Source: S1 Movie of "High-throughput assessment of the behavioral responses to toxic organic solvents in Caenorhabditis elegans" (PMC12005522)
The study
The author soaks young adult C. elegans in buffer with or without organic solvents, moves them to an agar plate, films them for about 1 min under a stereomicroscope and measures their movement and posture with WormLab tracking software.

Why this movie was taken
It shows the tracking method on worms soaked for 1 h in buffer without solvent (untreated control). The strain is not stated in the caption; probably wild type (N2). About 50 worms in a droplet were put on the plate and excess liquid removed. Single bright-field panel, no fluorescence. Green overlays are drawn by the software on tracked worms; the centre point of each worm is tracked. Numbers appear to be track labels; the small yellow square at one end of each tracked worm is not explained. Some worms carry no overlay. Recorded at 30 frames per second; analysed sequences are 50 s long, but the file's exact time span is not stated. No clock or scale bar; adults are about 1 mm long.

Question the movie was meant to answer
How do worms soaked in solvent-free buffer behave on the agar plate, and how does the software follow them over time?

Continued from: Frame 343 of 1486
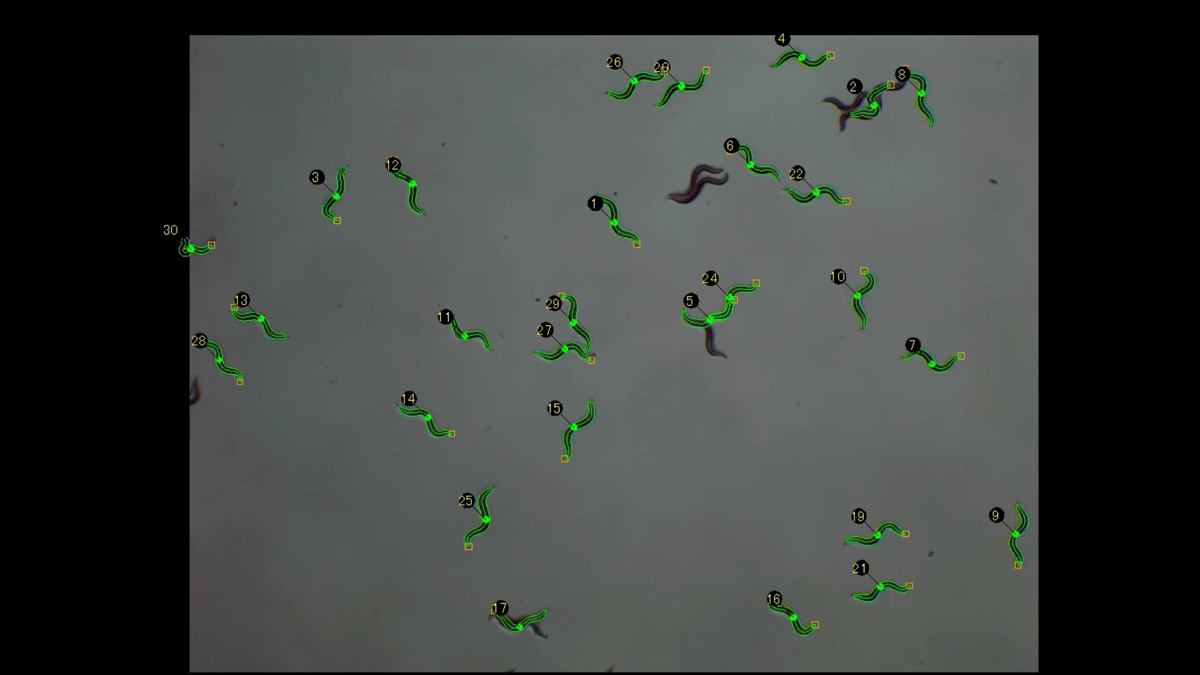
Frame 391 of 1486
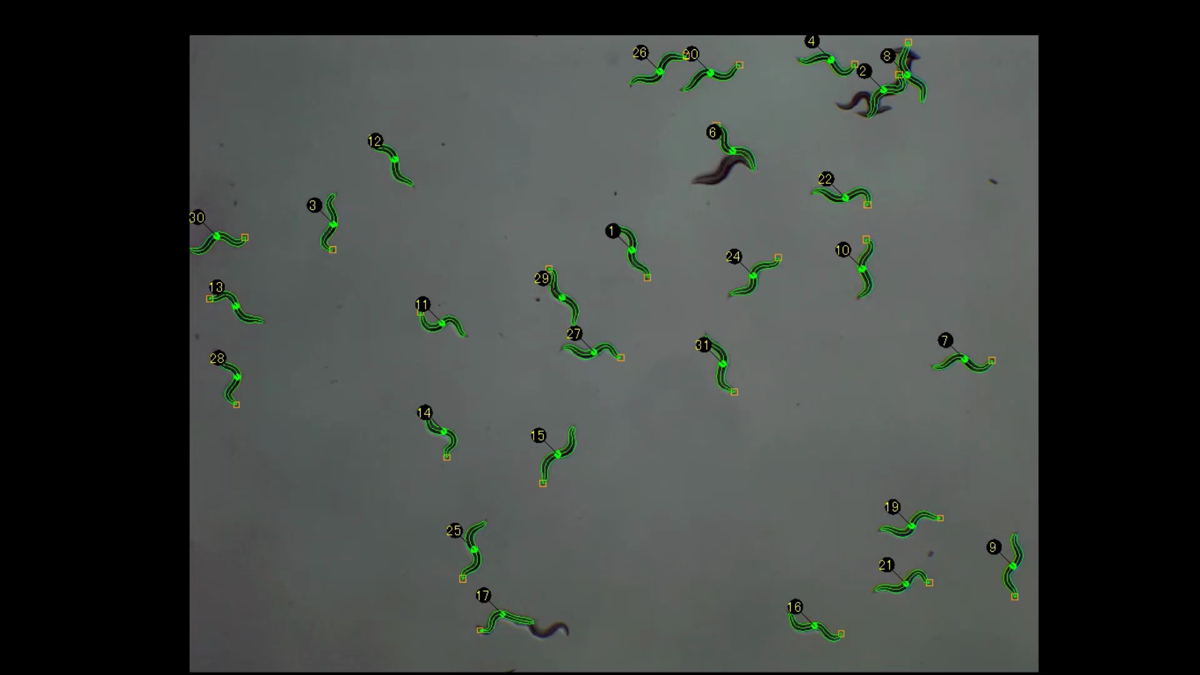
The worms keep their forward rhythm: over about 1.6 s, free-running animals such as 1, 7, 12 and 22 advance nearly half a body length, so speed still shows no decline. The original worm 5 now crawls clear of 24 and is retracked as 31. This confirms that its apparent slowing was partly mistracking, and the crossing caused no visible reversal. Worm 27 likewise slides clear of 29's rear.

The thick pair's forked fronts close back into one thick body within about 0.7 s, so they were not steadily peeling apart as I suggested. Head swings can open a gap, but the water film probably zips the bodies together again once the bends realign. The pair then drives into 6's side; 6 keeps moving head-first but covers less ground, perhaps from mechanical drag.

The original worms 17 and 18 draw out in opposite directions, now nearly tail to tail, each holding the heading it had before the crossing; label 17 rides on the former 18 and the original 17 goes untracked. Around 2 and 8, several bodies overlap, so their outlines cannot show whether either changed direction.

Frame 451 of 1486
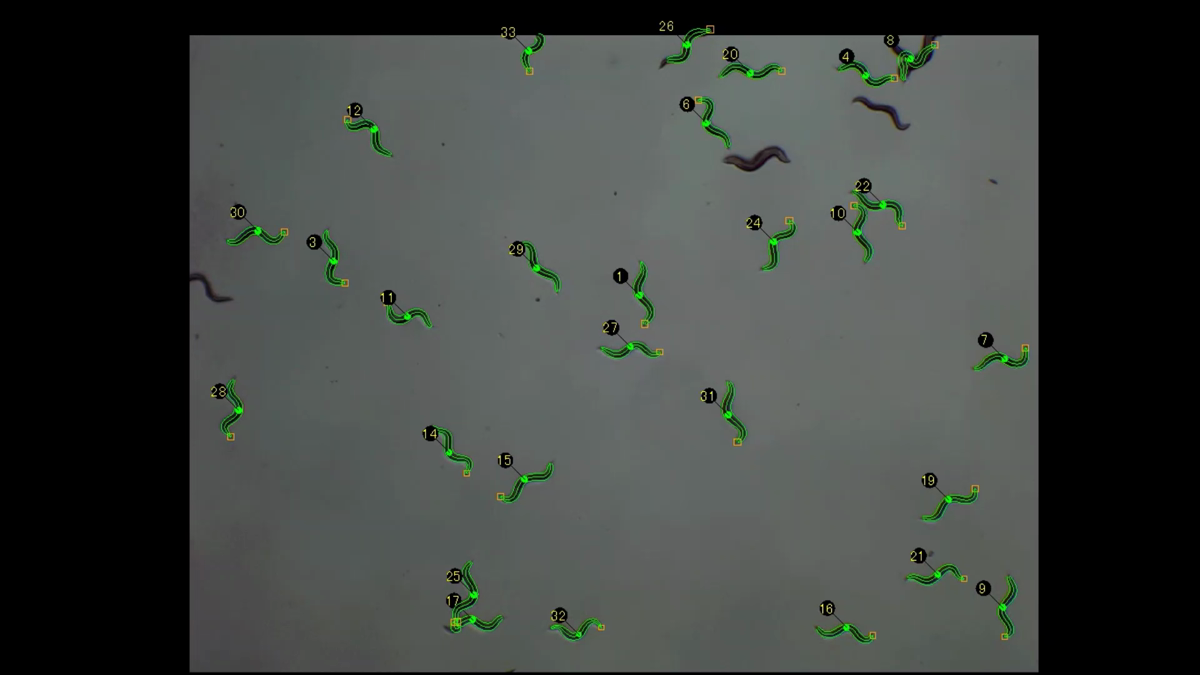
The untreated worms keep a regular forward rhythm, and this interval shows a whole cycle of it. If 30 frames per second holds, 2 s have passed: the heads of 1, 24 and 27 swing to one side, across, and back in roughly 1.7 s. That is near 0.6 Hz, at the fast end of the group's crawling rhythm of about 0.5 Hz. Most midpoints advance half to two-thirds of a body length, so pace holds.

Worm 6 pulls clear of the thick pair, which crawls on as one S, so contact at most briefly hindered it. Worm 10 pushes its head onto 22's rear and 25 runs its head onto 17's front, with no visible reversal so far. The original worm 17 is retracked as 32, still on its old heading but now with the marked end leading, which shows that its earlier backward-looking travel was a head-tail misassignment. An untracked worm crawls out of the group near 8 as label 2 vanishes, consistent with a faulty outline there. Worm 33 enters the field while 13 and 26 reach its edges.

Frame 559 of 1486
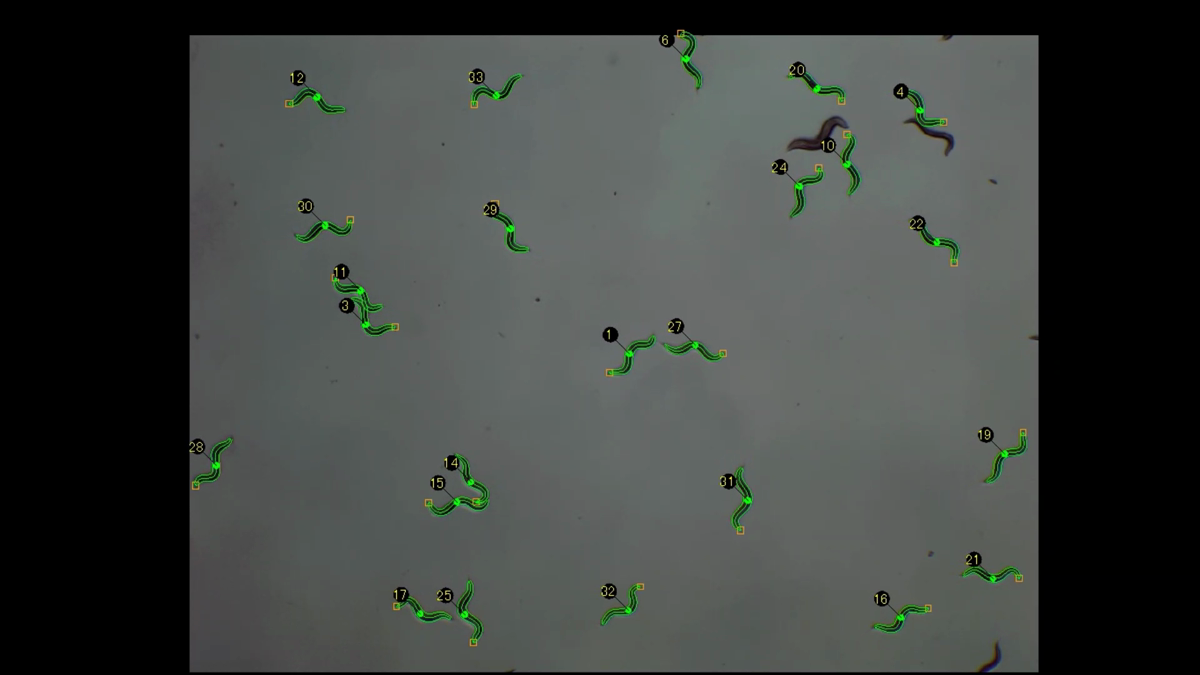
The untreated worms sustain forward crawling through a longer interval, about 3.6 s if 30 frames per second holds. Worms 10, 12, 19, 20, 22, 27 and 30 each advance about one body length, so the motor rhythm still shows no fatigue.

Worm 25 gives the first visible backing after contact. Its head presses onto 17's body, its midpoint then slips backward by about a fifth of a body length in roughly 1 s, its nose comes free, and it steers round 17's tail and moves on. In other work, a head-on collision triggers reversal, partly through ASH and FLP neurons (PMC3145979), so this was probably a brief touch response, though a push from 17 could add to it.

Other contacts redirect worms without evident reversal. Worm 1 runs head-first into 27's side, bends toward 27's tail and emerges on a new heading, while 27 continues. Worms 3 and 11 meet head-on and slide past, now overlapping at their rears. Worm 14 gains less ground as its front hooks against 15's rear.

The thick pair still travels as one. Worms 7, 9 and 26 reach different edges and lose their tracks, which suggests dispersal without a common heading.

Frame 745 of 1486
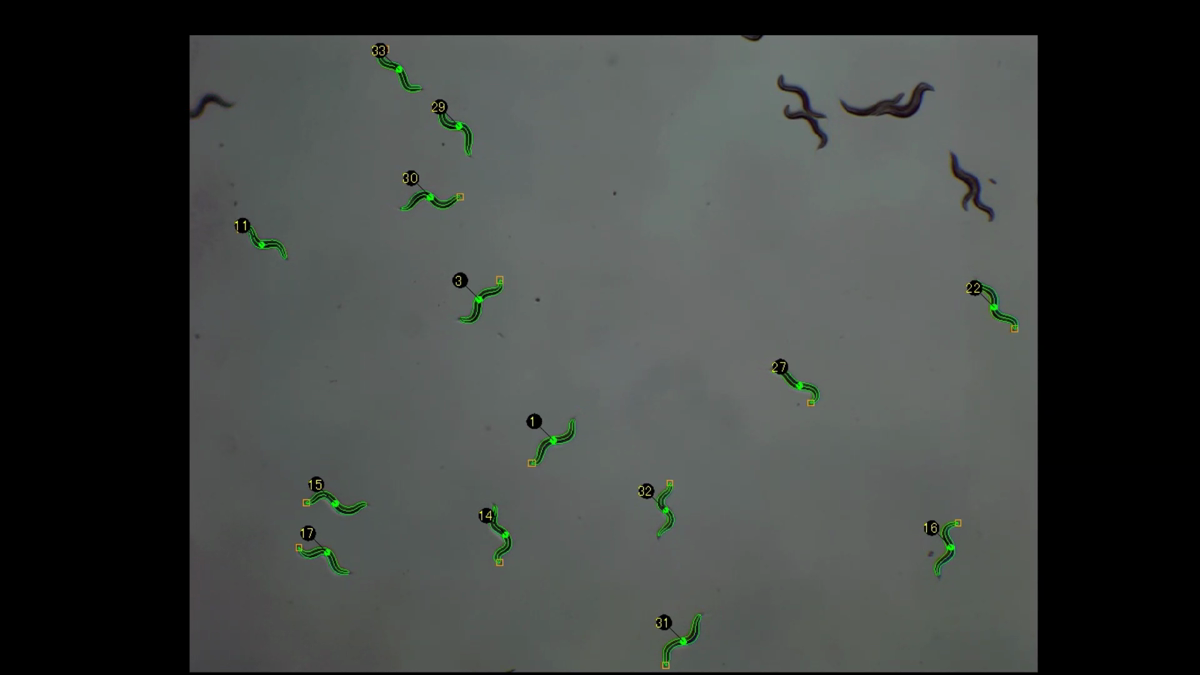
The untreated worms keep their forward rhythm: over about 6.2 s at 30 frames per second, most free-running animals advance about 1.4 to 1.8 body lengths with no evident reversal, so pace shows no fatigue. Individuals differ, with worm 31 covering over two lengths. Worm 14 covers only about one, even after clearing 15, so that contact alone cannot explain its slowness. Worm 25 leaves at an ordinary pace once free of 17, so its backing was a brief interruption of the forward drive. Worms 3 and 11 complete their head-on pass.

Contact can also gather worms. Worms 4 and its neighbour settle along each other and travel together; 20 slows against the thick pair and joins its side, while 10 and 24 remain crossed. Capillary force in the water film probably holds these bodies, as surface tension does in dense C. elegans groups in other work (PMC6379388), though active aggregation cannot be excluded. These four lose their tracks without stopping, and six others lose theirs on reaching the edges, further evidence of dispersal.

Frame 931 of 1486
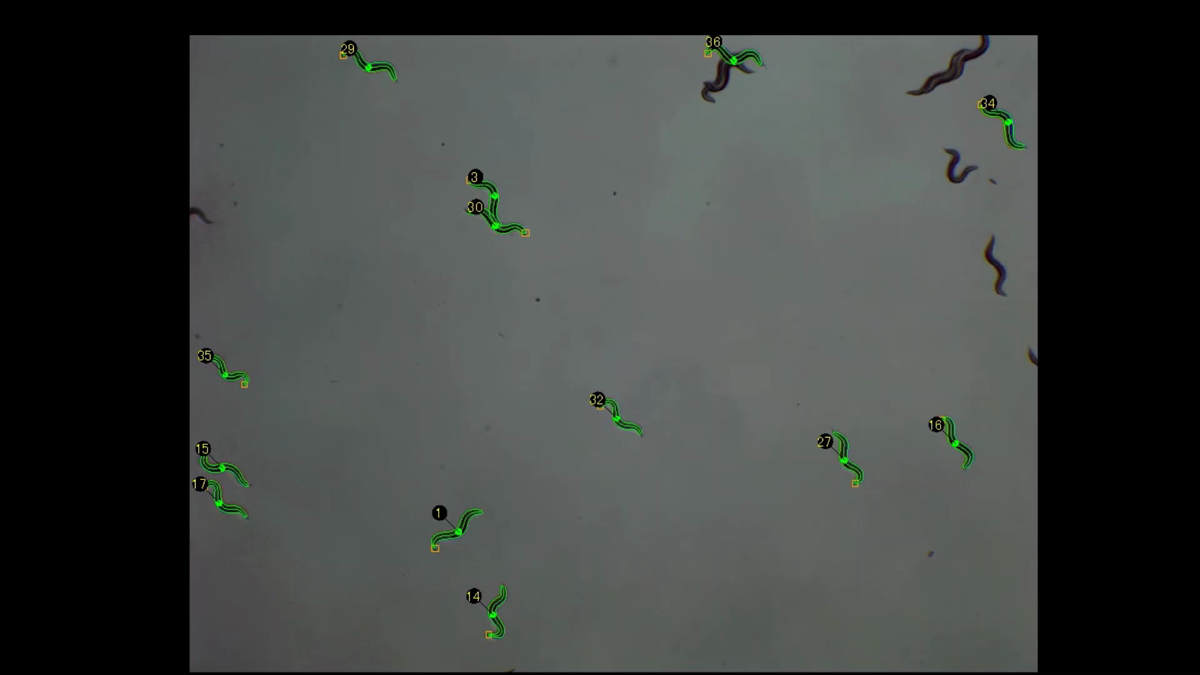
The forward circuit gives way to a full reorientation in one untracked worm. The aligned pair near 22 crawls on together for about 3 s, then one member backs up along the other by roughly half a body length in about 2 s (27.5–29.6 s), with the end that had been leading now trailing, and curls that end into a tight U that it holds to the end of the interval. This is a reversal followed by a deep, omega-like turn; in other work, premotor interneurons such as AVA drive backward movement. Prolonged body contact may have triggered it, or it may be spontaneous. Its partner runs straight on, and the separation weakens my suggestion of active aggregation.

Most others hold their forward rhythm: over about 6.2 s at 30 frames per second, worms 1, 15, 16, 17, 29 and 32 advance roughly 1.5 to 1.9 body lengths, while 14 remains slow at just over one. Worms 3 and 30 cross and keep going, with no evident reversal.

The thick bundle that 20 joined still travels as one S, covering only about one length, probably because capillary force and drag couple the bodies. The crossed pair tangles with an entering worm, so 36's outline there is unreliable. Worms 34 and 35 crawl in as 11, 22, 31 and 33 reach the edges, so traffic runs both ways.

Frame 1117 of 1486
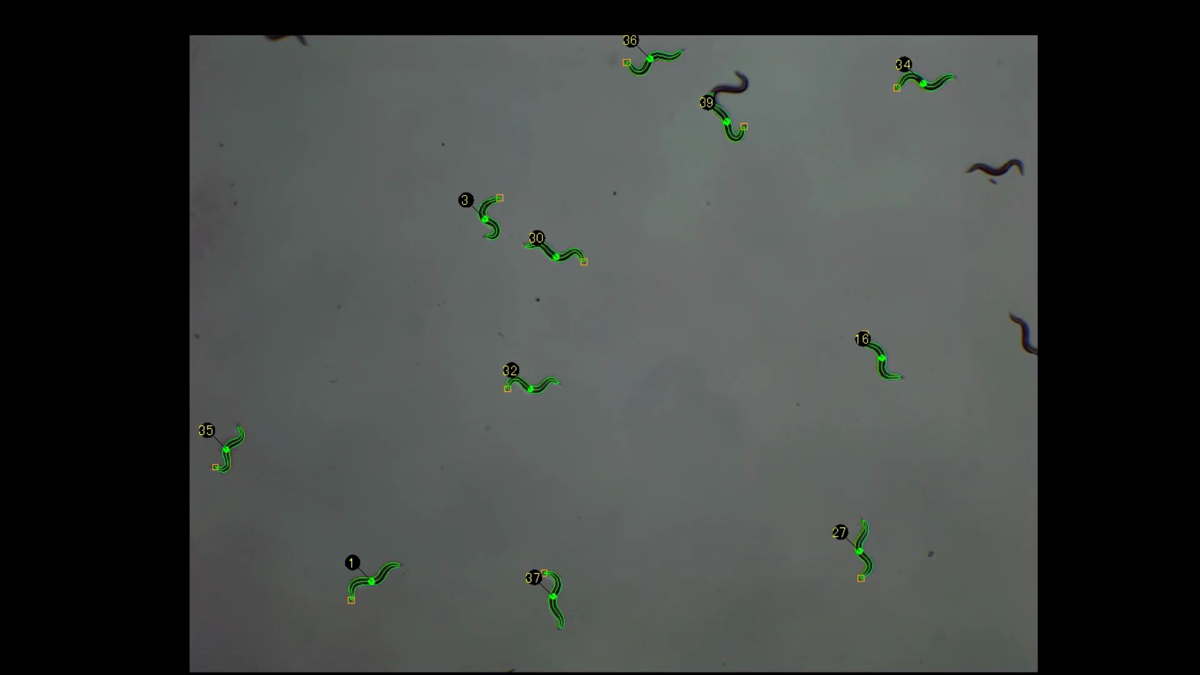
More worms now switch into reverse. Worm 3 gives the clearest case: it crawls marked end first for about 2 s, clears 30, stalls for about 1 s, then backs up by roughly four-fifths of a body length over about 3 s. Its front swings across as it slows, perhaps the start of a reorienting turn. No neighbour touches its front, so this is probably spontaneous. In other work, command neurons such as AVA shift drive from forward to backward motor neurons during such reversals.

Worm 39's untracked partner also reverses. It first pushes its head out sideways from beneath 39, then withdraws it and emerges tail-first on the other side, backing about half a body length by the end of the interval. The two had been pressed together, so contact may have contributed.

The U-shaped worm opens its bend and crawls off head-first on a new heading, completing the turn begun after its reversal. The rest keep close to their pace: over about 6.2 s, worms 1, 16, 27, 32 and 34 advance roughly 1.3–1.6 body lengths. The tangle loosens as 36 leaves. Worms 14, 15 and 17 leave the field while 37 enters, continuing the exchange.

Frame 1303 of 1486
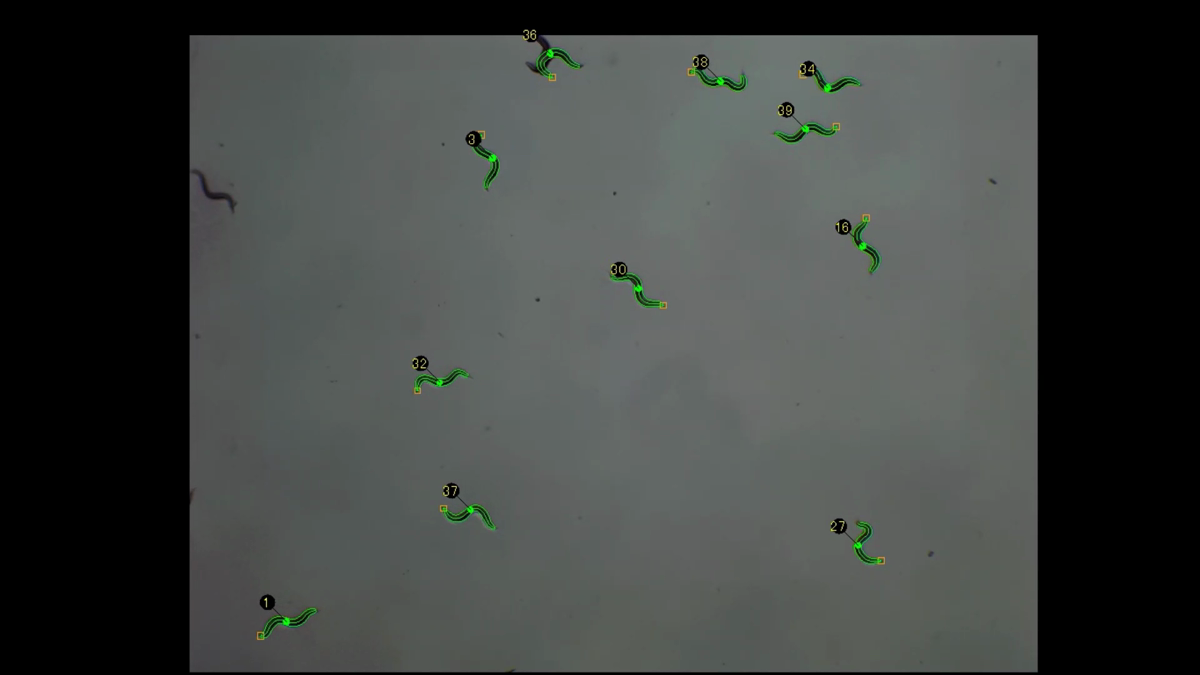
The worms return to forward crawling after their pauses and reversals. Worm 3 idles for about 2 s, then advances marked end first, gaining nearly one body length in 4 s. I see no deep omega-like bend, so its reorientation was modest at most; in other work, short reversals often precede small heading changes.

Worm 27 now behaves similarly: it rocks slightly back and forth for about 2.5 s, then backs up by roughly a third of a body length in about 2.5 s and swings its front sideways. Nothing visible touches it, so this is probably another spontaneous switch, with forward drive giving way briefly. Worm 38, 39's former partner, backs a little further, pauses, then turns sharply toward its marked end and leaves, its bent rear still following the turn; reversal and sharp turn together reset its heading.

The others keep pace: 1, 16, 30, 32, 34 and 37 advance about 1.3–1.7 lengths, showing no general fatigue. Worm 36 meets an entering worm, making its latest outline unreliable. Worm 35 exits the field.

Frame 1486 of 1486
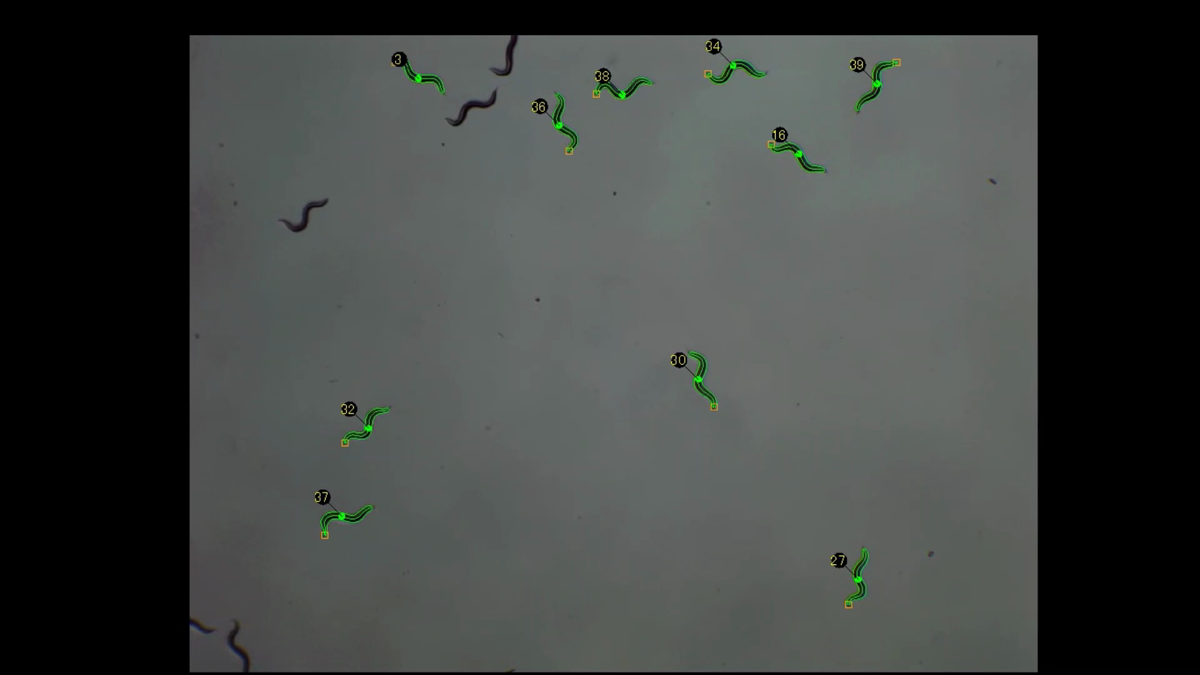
The untreated worms end the recording still crawling forward. Typical free-running pace is about 0.23 body lengths per second, against about 0.25 over the first 30 s at 30 frames per second, so there is at most a slight fall over about 50 s. In the last 6 s or so, worms 3, 16, 30, 37 and 38 advance about 1.4 to 1.8 body lengths, marked end leading. Worm 30 repeats its posture about every 2 s, matching the group's rhythm near 0.5 Hz. Worm 3 thus recovers fully from its reversal and runs on.

Worm 27 recovers more slowly. Its midpoint stays put for about 2 s while the marked end swings across, then it creeps half a length on a slightly changed heading. Forward drive is probably returning gradually, with a gentle reorientation.

Worm 36 pulls free of its neighbour and moves off, so contact again does not hold. Worm 1 loses its track at the edge while still crawling, as others enter. The drop from 20 tracked worms to 10 therefore mainly reflects dispersal and missed outlines, not paralysis; this is the baseline for judging solvent effects.

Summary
Each worm crawls by passing dorsoventral bends from head to tail. Known work attributes this to motor neurons that contract muscle on one side while relaxing the other. The agar's water film resists sideways slip, turning bends into thrust. Times assume 30 frames per second.

At 0 s most worms hold S postures, several still clustered. By 1.6 s they are crawling and the central knot is loosening. Heads swing at about 0.5 Hz (mostly 0.45–0.6) and free-running worms advance about a quarter of a body length per second, roughly 0.25 mm/s for 1 mm adults. From 3 to 19 s many cross or meet head-on and keep going; worm 25 is an exception, backing briefly off 17 at about 16 s. By 25 s some travel pressed together; one member of an untracked pair then reverses and makes a deep U-turn (27.5–37 s), while a thick bundle persists to at least 31 s. Further reversals follow in worm 3 (34–37 s), 38 (36–40 s) and 27 (40–42 s); all resume forward crawling. Pace falls only slightly, to about 0.23 lengths per second by the end, while many worms leave the field and some enter.

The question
The movie answers this partly. Worms soaked in solvent-free buffer crawl actively in S postures, mostly forward, with occasional pauses, reversals and turns, at least one of them deep; frames 1–148, 451–931 and 931–1486 show this.

The software follows isolated worms well, but contact and field edges break tracks. Labels 5 and 24 divide apparently one animal at frame 343, label 15 switches worms near frame 262 and label 17 by frame 343, and crowded pairs go untracked at frame 745. Head assignment can fail: early worms 15 and 17 travelled marked end last, yet kept their headings through their crossings and were retracked as 29 and 32 with the leading end marked. Tracks fall from 20 to 10, mainly through dispersal and missed outlines. Two of the clear reversals began in untracked worms, so tracks alone undercount them. Without a solvent-treated group, solvent effects cannot be judged.

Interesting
1. Worms rarely back away from one another. Worms 11 and 27 and worms 6 and 22 meet head-on and slide past (6–11 s), whereas worm 25 backs about a fifth of a length off 17's body. In other work, gentle touch excites head nociceptors only at the nose tip (PMC3145979), so sliding contact may miss it, or soaking may dull touch responses. I am confident of the passes, unsure of the cause. Compare worm contact with a calibrated nose touch, in soaked and unsoaked worms, with calcium imaging of ASH and AVA.

2. Some worms travel pressed together with matching bends; the thick pair's fronts fork at 10–11 s, then close again. Capillary force is likely, since surface tension holds colliding worms together against their muscles in other work (PMC6379388), but active aggregation remains possible. Vary surface moisture, and pair live worms with immobilised ones.

3. Apart from worm 25's brief backing, I found reversals only after about 27 s, although fewer worms were then in view. In other work, reorientations are most frequent soon after removal from food and then decline (PMC12310198). Recent immersion or transfer may favour forward runs at first, but overlaps and lost tracks could hide reversals, so confidence is low. Score reversals blind at several times after transfer, at low density, against unsoaked worms.

